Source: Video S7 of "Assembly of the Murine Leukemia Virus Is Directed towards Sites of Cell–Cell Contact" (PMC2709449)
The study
The authors use spinning disc confocal microscopy (z-stacks over time) to follow single particles of a model retrovirus, murine leukemia virus (MLV), as they form in living producer cells cultured together with uninfected target cells.

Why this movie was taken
It is a control pairing. The producer is a HEK293 cell transfected with MLV components, including Gag-YFP (red), which labels the viral structural protein and virus particles. Unlike most of the other producers in the study, it does not express dynamin2-CFP. The target is a HEK293 cell expressing the MLV receptor tagged with CFP (mCAT1-CFP, green), so green reports receptor only. Left panel: red channel alone; right panel: red and green merged, same field. A clock is printed at top right of each panel, starting at zero; the frame interval is not given in the caption. The final frame appears to be an overlay of all time points (its clock digits are superimposed), not a real moment. Playback 10 frames/s. No scale bar is visible in the frames.

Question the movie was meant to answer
Where on the producer cell do new virus particles appear, how often, and what do they do afterwards, when the producer lacks dynamin2-CFP?

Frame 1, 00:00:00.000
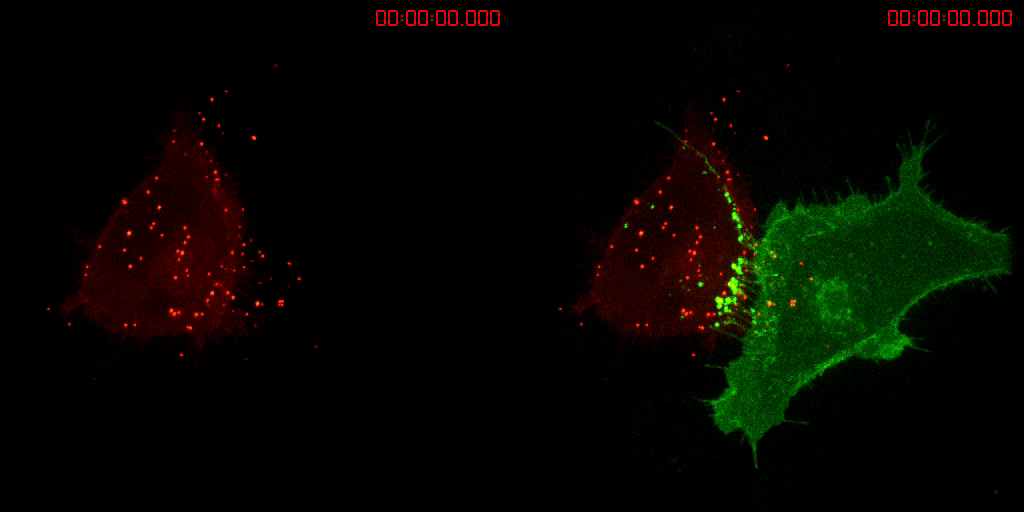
The producer cell makes the viral structural protein Gag in its cytosol. From work on MLV, Gag collects under the plasma membrane, where thousands of copies build a particle that buds off. Viral Env, presumably among the transfected MLV components, binds mCAT1 on the target; elsewhere this adhesion has been shown to stabilise target filopodia and to draw assembly toward the contact. The movie asks where and how often new particles appear, and whether they stay or transfer, when no dynamin2-CFP is present to influence the outcome.

The pair is already engaged at time zero. The producer holds a dim, diffuse Gag-YFP pool, the probable supply for assembly, plus many puncta over its whole body. Some puncta lie near the contact, others well away, so existing Gag is not confined there. The target carries mCAT1-CFP on its surface and fine filopodia, several reaching onto the producer. There the receptor is concentrated in bright, rounded bodies, probably Env-engaged filopodial tips or target membrane the producer has engulfed. A few Gag puncta overlie the target, consistent with earlier transfer, though a stack view may not separate above, on and inside. One frame cannot tell budding sites from released particles or Gag in endosomes; new appearances will be the test.

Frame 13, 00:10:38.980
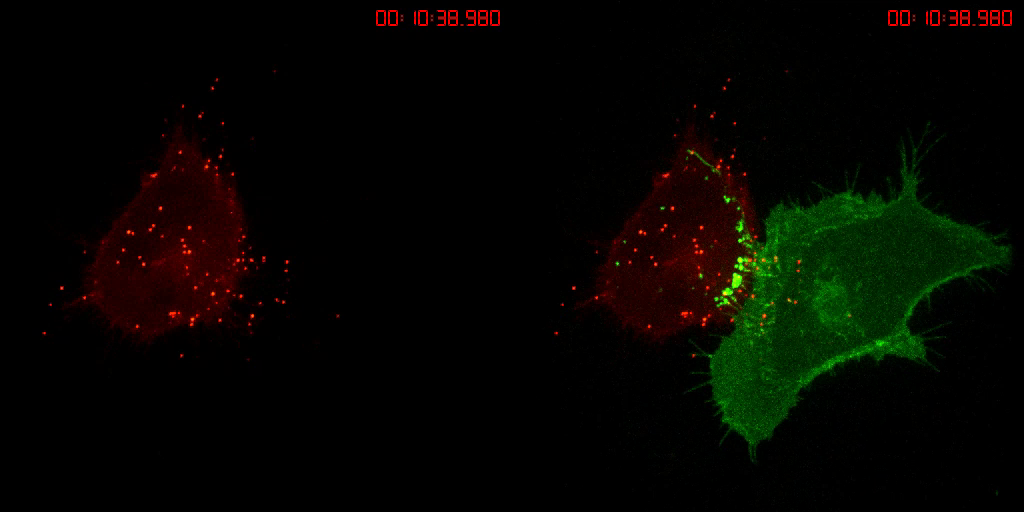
The two cells keep a stable adhesive contact for over 10 minutes while the surrounding membrane remodels, probably because Env-receptor binding anchors the target's protrusions. The mCAT1-rich bodies stay at the interface and draw into a tighter row, whereas the long filopodium lying over the producer shortens progressively. Away from the contact, the target's lower lobe spreads and rounds, and the producer's far edge pulls in slightly, with a few Gag puncta lying outside it, possibly left on retraction fibres.

One new particle is probably starting to assemble. From about 7 minutes a faint Gag punctum appears on a bare patch of the producer, away from the target, and brightens steadily without moving, as expected when cytosolic Gag adds to a growing bud. The producer's other puncta mostly persist, so most were made before the recording began.

Gag puncta over the target shift and separate from one another. One appears beside the target's perinuclear receptor pool just over 5 minutes in and stays there, consistent with uptake, although its arrival was not followed and depth is unresolved. By the end, several puncta line up along the upper contact; these could be new assemblies or existing particles moving in.

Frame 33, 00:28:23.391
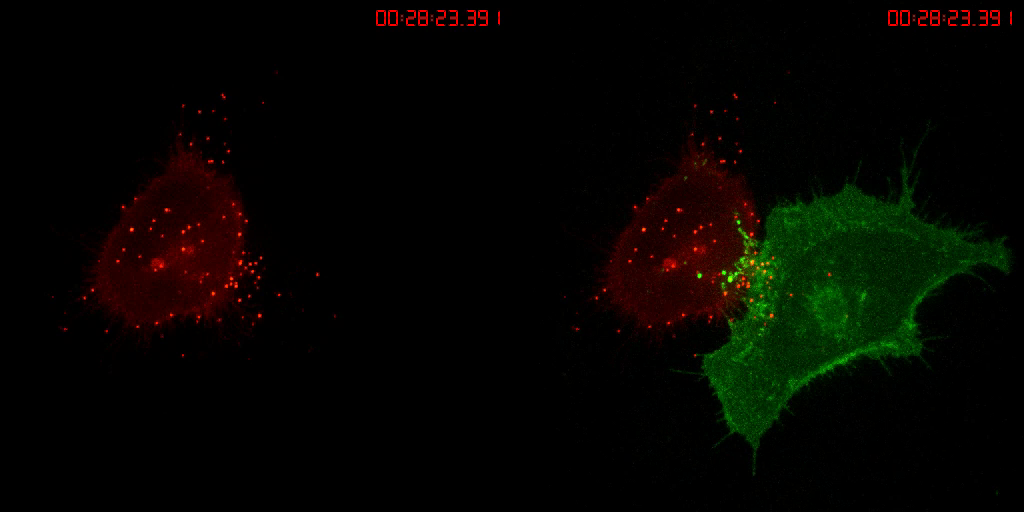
The contact is becoming a major site of Gag accumulation, while the producer also makes new particles elsewhere. Gag puncta over the producer's contact edge and the target's rim rise from about 11 to 18, most of the gain after about 21 minutes. This needs no dynamin2-CFP. A tight clump on the producer's edge breaks up as its puncta spread toward the target, and some puncta near the producer's lower contact side are gone, so arrival and rearrangement contribute. One contact punctum is just beginning to brighten at the end and may be a local birth.

Clearer births occur away from the target. On or beside the producer's free margins, three faint puncta appear between about 21 and 25 minutes and brighten over roughly 5 to 7 minutes, close to the 8-9 minutes measured for HIV-1 assembly [PMC2766258]. Assembly is therefore not confined to the contact.

The mCAT1-rich bodies shrink and break up, and the long filopodium fades to fragments, while target membrane at the contact becomes brighter and more punctate. The target is probably withdrawing or internalising Env-engaged membrane. One body that has sat apart over the producer since time zero stays there, dimming and recovering around 15 minutes; it is possibly engulfed.

Inside the producer, two diffuse Gag patches brighten gradually from about 17 minutes, perhaps Gag collecting on perinuclear endosomes. Few puncta lie deep over the target, so there is little sign of onward transport.

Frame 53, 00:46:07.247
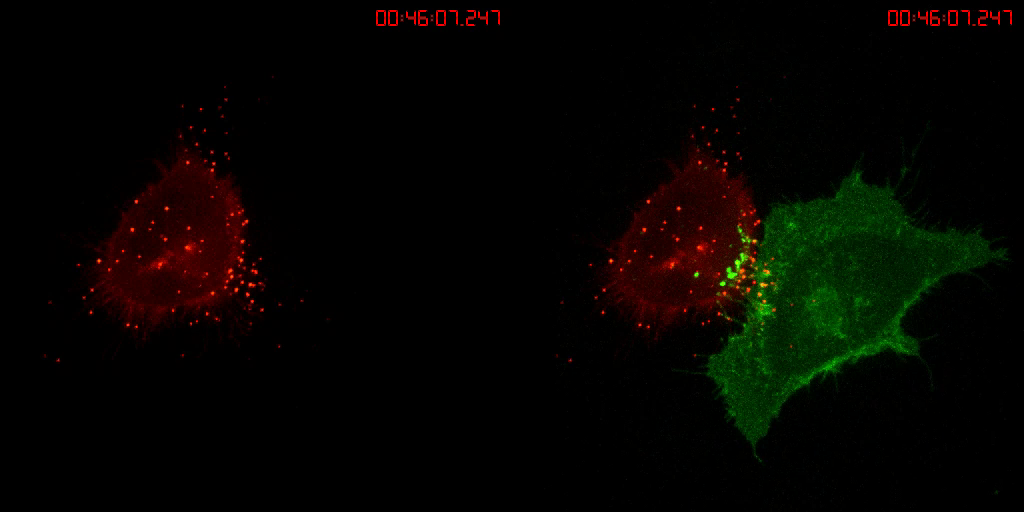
The producer is in its busiest spell of visible assembly, much of it on its free margins. At least seven Gag puncta away from the target emerge from background and brighten in place to a plateau, typically over 5 to 8 minutes: several on or beside the margin facing away from the target, others on the lower margin, toward the upper tip and over the cell body. These are best read as single particles assembling from the cytosolic Gag pool, though growth alone does not show when each buds.

The contact keeps its dense cluster and gains modestly, from about 18 to 21 puncta. At least one punctum brightens there between about 28 and 36 minutes, a probable birth. Others move slowly outward from the producer's edge onto the target's rim, some overlapping mCAT1-rich membrane; this is consistent with transfer. Crowding hides births here, so the count at the contact is a minimum.

Onward transport stays sparse. The punctum beside the target's perinuclear pool remains almost in place and dims progressively, while other puncta keep their brightness. It may be losing Gag-YFP after uptake, or YFP may be quenched in an acidic endosome; bleaching alone is less likely.

The mCAT1-rich bodies regroup into a bright row at the interface, probably as target membrane stays tethered there. The producer's lower margin draws in, exposing thin fibres, and its internal Gag patches become brighter and more elongated, consistent with endosomal accumulation.

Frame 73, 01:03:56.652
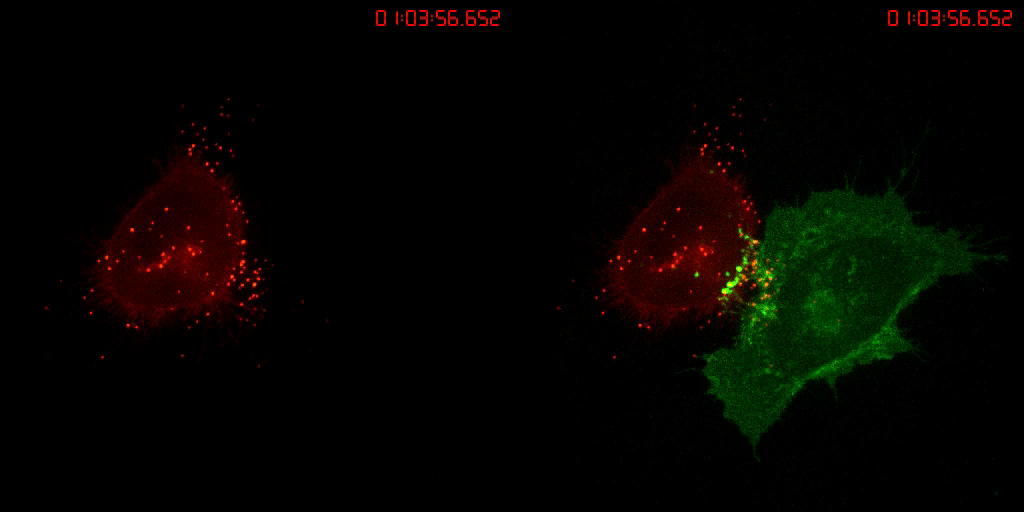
The contact keeps its virus particles and receptor-rich membrane while both cells remodel around it, and visible assembly is slowing. The Gag cluster stays at the target's edge without growing overall, from about 21 puncta to 16, and increasingly overlaps bright mCAT1 membrane. This fits particles held by Env-receptor binding, although overlap in a stack view does not prove attachment or uptake. From about 53 minutes a small dark space opens between the mCAT1 row and the target's edge, with Gag puncta still lying across it, so the membranes are starting to part there.

Some assembly continues. Two puncta on the producer's contact side, and one on its free margin, brighten from background to a plateau between about 47 and 56 minutes. Few new ones start after about 52 minutes, while the gap and target movements continue.

Onward movement remains slow and sparse. One faint Gag punctum over the target drifts gradually toward its lower lobe, away from the perinuclear receptor pool, which argues against rapid motor-driven transport inward; it may be riding on the cell surface.

Inside the producer, the elongated Gag patches resolve by the end into a chain of discrete puncta, perhaps Gag concentrating on separate endosomes. Meanwhile the target withdraws its upper peak and, from about 58 minutes, extends small ruffled protrusions from its free lower margin, so the cell remains motile.

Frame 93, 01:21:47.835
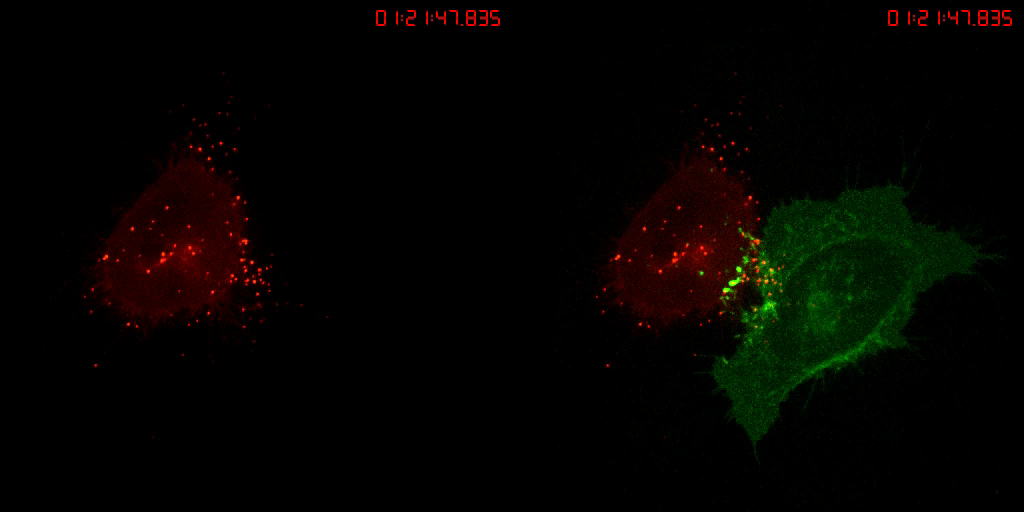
The target is pulling part of its edge back from the producer, but the adhesion keeps hold of membrane and particles. Below the row of mCAT1-rich bodies, a dark gap widens, clearest from about 19 minutes past the hour, and thin receptor-bearing strands still link the two sides. The row itself stays by the producer, so those bodies are probably tethered there, perhaps as ends of stretched retraction fibres. A separate mCAT1-rich patch condenses on the target's side of the gap.

The Gag cluster spreads slightly toward the target, with some puncta beyond the gap. Particles bound to withdrawing target membrane would move this way, so the shift need not mean new assembly or uptake. No clear rise in particle number is visible, and few puncta lie deeper over the target.

The target's lower margin extends a protrusion, longest around 1 h 13 min, then withdraws it; its lower lobe narrows on the side facing the producer. Inside the producer, the Gag puncta persist, consistent with a stable internal store.

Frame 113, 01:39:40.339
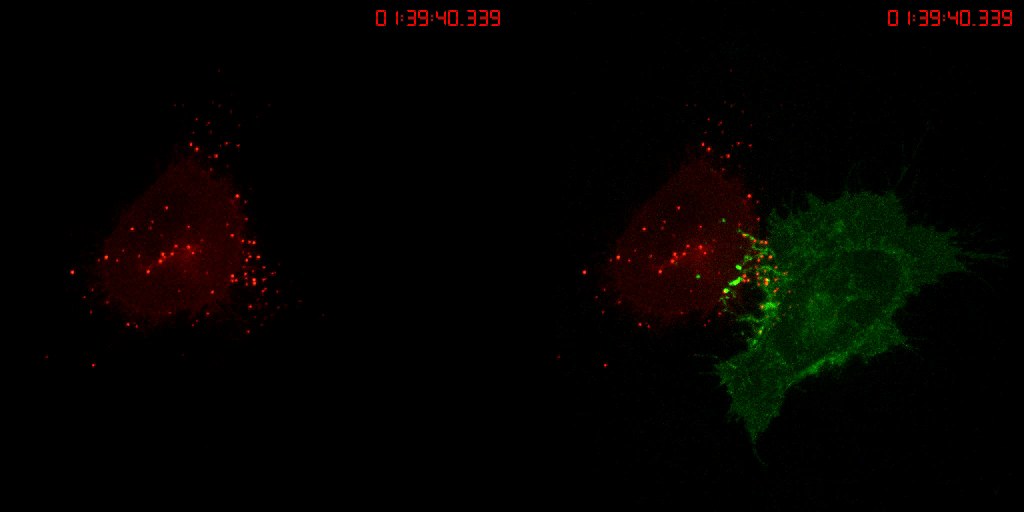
The contact is being stretched into a web of tethers as the target keeps withdrawing, yet it still holds particles and receptor. From about 1 h 31 min the target's upper edge beside the producer becomes ragged and mCAT1-rich strands stand out, one reaching back over the producer. Env-receptor binding probably anchors these as retraction fibres. Gag puncta persist among the strands at a steady number, about 16, and several from the producer's edge have crept outward with them. No new particle is seen to brighten from background, so retained particles explain the cluster better than frequent new assembly.

Away from the contact, the producer sheds or extends a particle from its free margin. Three bright Gag puncta that had each assembled there earlier crowd together, and at about 1 h 23 min one leaves the group, moves past the margin within a few minutes and then stays a short distance outside the cell body. Whichever of the three it was, it had been made at this margin, so assembly and departure need no target contact. It may have been released onto the substrate or carried out on a thin fibre.

The target's free lower margin pushes out a small lobe at 1 h 28 min, then broadens into a sheet as its far tip retracts, suggesting actin-driven spreading away from the contact.

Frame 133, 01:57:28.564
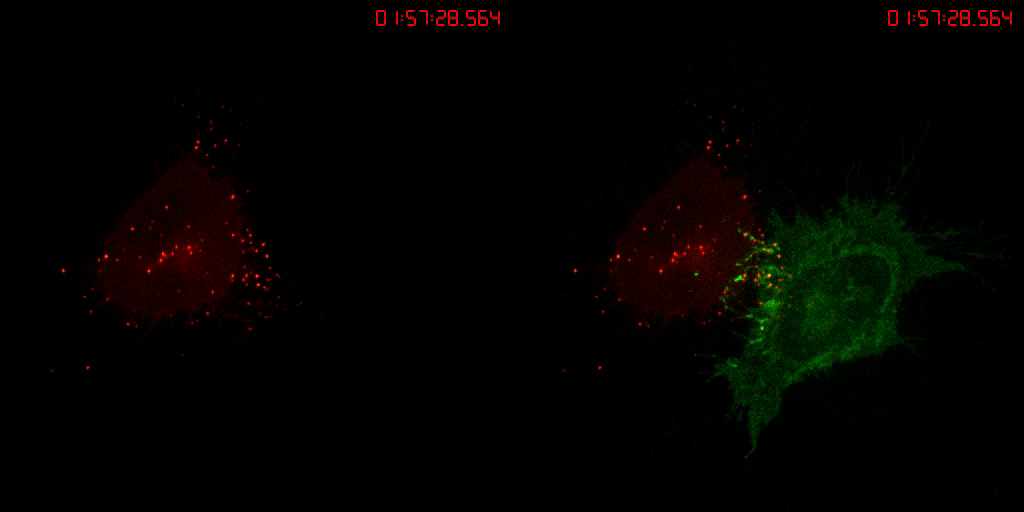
The target keeps withdrawing from the contact, but now the receptor-rich row is giving way while most virus particles remain. From about 1 h 43 min the bright mCAT1 bodies beside the producer shrink, and by 1 h 57 min only small fragments and thin strands are left, with less than half of the row's excess receptor signal. This loss is measured relative to the rest of the target, which dims far less, so bleaching alone is unlikely; the tethered membrane may be draining back along the strands, breaking up or being internalised.

The Gag puncta persist among these strands, falling only slightly in number. Several in the upper group shift toward the target, and some overlap mCAT1, consistent with Env-bound particles carried by withdrawing membrane. No punctum is seen growing from background, and no track leads deep over the target, so retention still explains the contact better than continuing assembly or uptake.

The target also draws in its upper and far edges, leaving spikes and probable retraction fibres, while its lower lobe narrows to a tail. The Gag punctum outside the producer's far margin moves a little further out early, then hardly moves, so it is only loosely held or its support shifts. The producer's internal Gag store stays stable.

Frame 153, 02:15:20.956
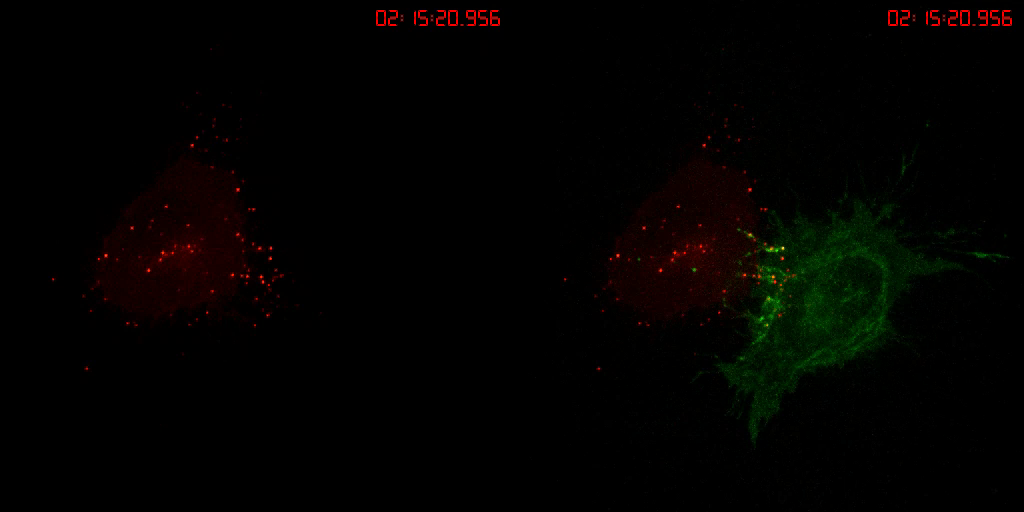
The target is still withdrawing, and the remaining bridges to the producer are thinning to a few strands that carry virus particles. The mCAT1 strands lying over the producer's lower edge shorten and fade, nearly gone by 2 h 15 min, while the upper ones persist with Gag puncta along them. Other puncta settle into a short row running from producer to target, with some overlapping mCAT1. Env-bound particles strung on stretched membrane would look like this. Particle number does not rise and none is seen travelling deep over the target, so this interval adds little evidence for new assembly or uptake.

The target's outer margin and tail also draw in, and mCAT1 stands out in beads and streaks on the fibres left behind, probably as membrane gathers there.

The producer keeps its shape and internal Gag chain. The punctum outside its far margin creeps outward again and loses about half its signal, mostly between about 2 h 03 and 2 h 10 min; slow drift on a fibre or the substrate, with gradual movement out of the imaged depth, is possible.

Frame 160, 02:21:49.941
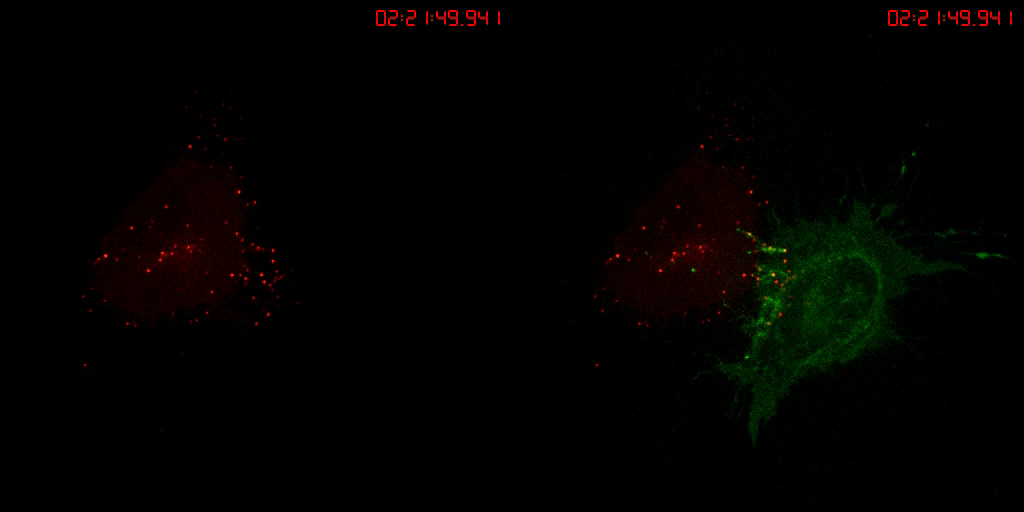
The contact has settled into a near-static tethered state: the remaining bridges hold both receptor-rich membrane and virus particles while the target's main body barely moves. The upper mCAT1 strand stays drawn out between the cells with Gag puncta along it and at its target-side end, and the short Gag row below keeps its arrangement. This fits Env-bound particles on anchored membrane. I see no convincing new particle and no track deep into the target, so retention still explains the contact best.

Away from the contact, the drifting Gag punctum beyond the producer's far margin is lost between about 2 h 16 and 2 h 17 min. Its sudden loss suggests detachment or movement out of the stack rather than gradual bleaching, and makes firm anchorage less likely. The other stray punctum, below the producer, shifts only slightly.

mCAT1 brightens into beads on the target's upper outer fibre and near its lower contact-side edge, probably membrane gathering along thinning retraction fibres. The producer's internal Gag chain persists.

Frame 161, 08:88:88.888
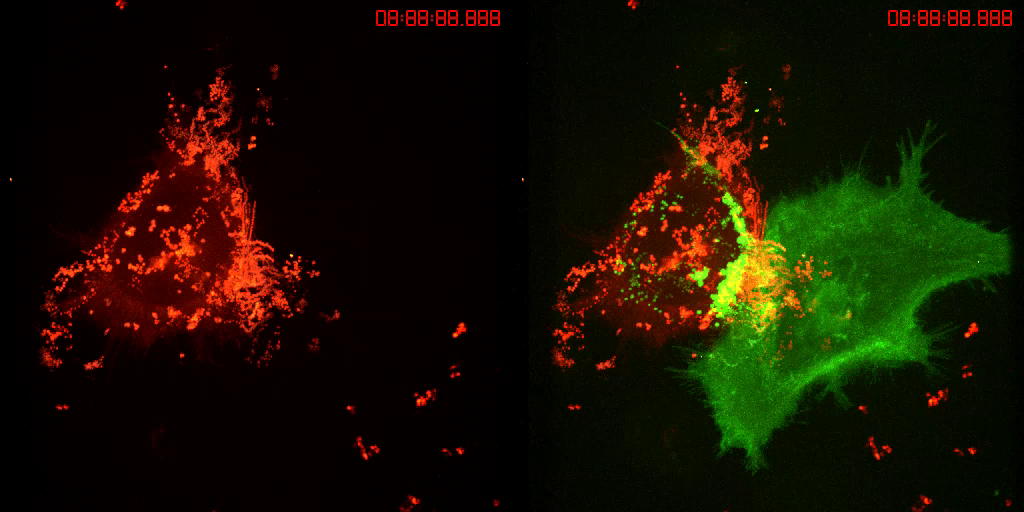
This view overlays the whole recording rather than showing a later moment, and it shows that Gag particles concentrate at the contact and stay near it. The densest Gag-YFP traces fill the interface and cover the target's edge, overlapping mCAT1. Many run as parallel, curved lines from producer toward target. Followed in time, such puncta move slowly outward from the producer's edge, some late in the recording, as Env-bound particles would if dragged together by withdrawing membrane. Straight parallel traces along the producer's upper edge also suggest shared movement. Few traces lie deeper over the target, so transfer beyond its edge looks limited and uptake remains unproven.

Elsewhere, the producer's puncta mostly leave small clusters, with a denser patch at its upper tip and more along the far margin, where several particles assembled and one departed. Gag is therefore not exclusive to the contact. Scattered mCAT1 puncta over the producer may be shed or engulfed target membrane. The Gag clumps on bare substrate beyond the target were each present at only one time point, so they are probably floating aggregates or debris passing through, not particles deposited there.

The overlay cannot count births, because one moving particle leaves many marks and an accumulation looks the same whether particles formed there or arrived. It shows polarised Gag without dynamin2-CFP, but the share of births at the contact needs the separate time points.

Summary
The producer makes Gag, which is known from other work to assemble MLV particles under the plasma membrane. Env on the producer probably binds mCAT1 on the target, anchoring target membrane at the contact. At time zero the cells are already joined: Gag puncta are spread over the producer, and mCAT1-rich bodies sit at the interface. From about 21 to 33 min Gag accumulates at the contact, which reaches about 20 puncta and later declines. New puncta also grow from background elsewhere on the producer, most often between about 21 and 45 min. Inside the producer, Gag patches brighten from about 17 min and resolve into a chain of puncta by 1 h 04 min. A small gap at the contact, visible from about 53 min, widens clearly after about 1 h 17 min as the target withdraws, bridged by receptor-bearing strands. The mCAT1-rich row breaks down from about 1 h 43 min, while Gag puncta remain on the thinning strands to 2 h 22 min. The contact thus keeps many of its particles even as the target pulls away.

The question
The movie answers this partly. Where: Gag accumulates mainly at the contact without dynamin2-CFP, but births are not confined to it. About twelve clear births lie away from the target, many on or beside free margins; about three are probable at the contact, where crowding and movement hide perhaps half. The true share at the contact is therefore unresolved. How often: these roughly fifteen births nearly all start between 7 and 52 min, about one every 3 min as a minimum; none is convincing in the second half, although comparable births should still have been detectable on the free surface. Each brightens mostly within 5-8 min, close to HIV-1 assembly [PMC2766258]. Afterwards: several contact-edge particles move slowly outward onto the target's edge, some with its withdrawing membrane, and none moves back in the same way. Few lie deeper, and uptake is unproven. On free margins most stay; one leaves at about 1 h 23 min. Any effect of dynamin2-CFP needs matched movies; the cells presumably still have their own dynamin.

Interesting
1. One mCAT1-rich body sits isolated over the producer from time zero to the end. The producer may have bitten off or engulfed target membrane. I am moderately sure it is detached, but not that it is internal. Producer membrane and endosome markers, with surface quenching or electron microscopy, would test this.

2. The producer's internal Gag chain barely moves between 1 h 22 min and 2 h 15 min. It could be Gag on anchored endosomes, but such stillness also fits particles stuck above or below the cell. Confidence is low. Late-endosome markers, depth-resolved views and an acid wash, or a pH-sensitive tag outside the particle, would separate these.

3. Three particles assemble on the producer's free margin, facing away from the target, and one leaves it at about 1 h 23 min, drifts outward and is lost near 2 h 17 min. I am confident it was made there, because all three candidates grew at that margin, but unsure it was fully released rather than carried on a fibre. A membrane dye and correlative electron microscopy would show whether it was attached.

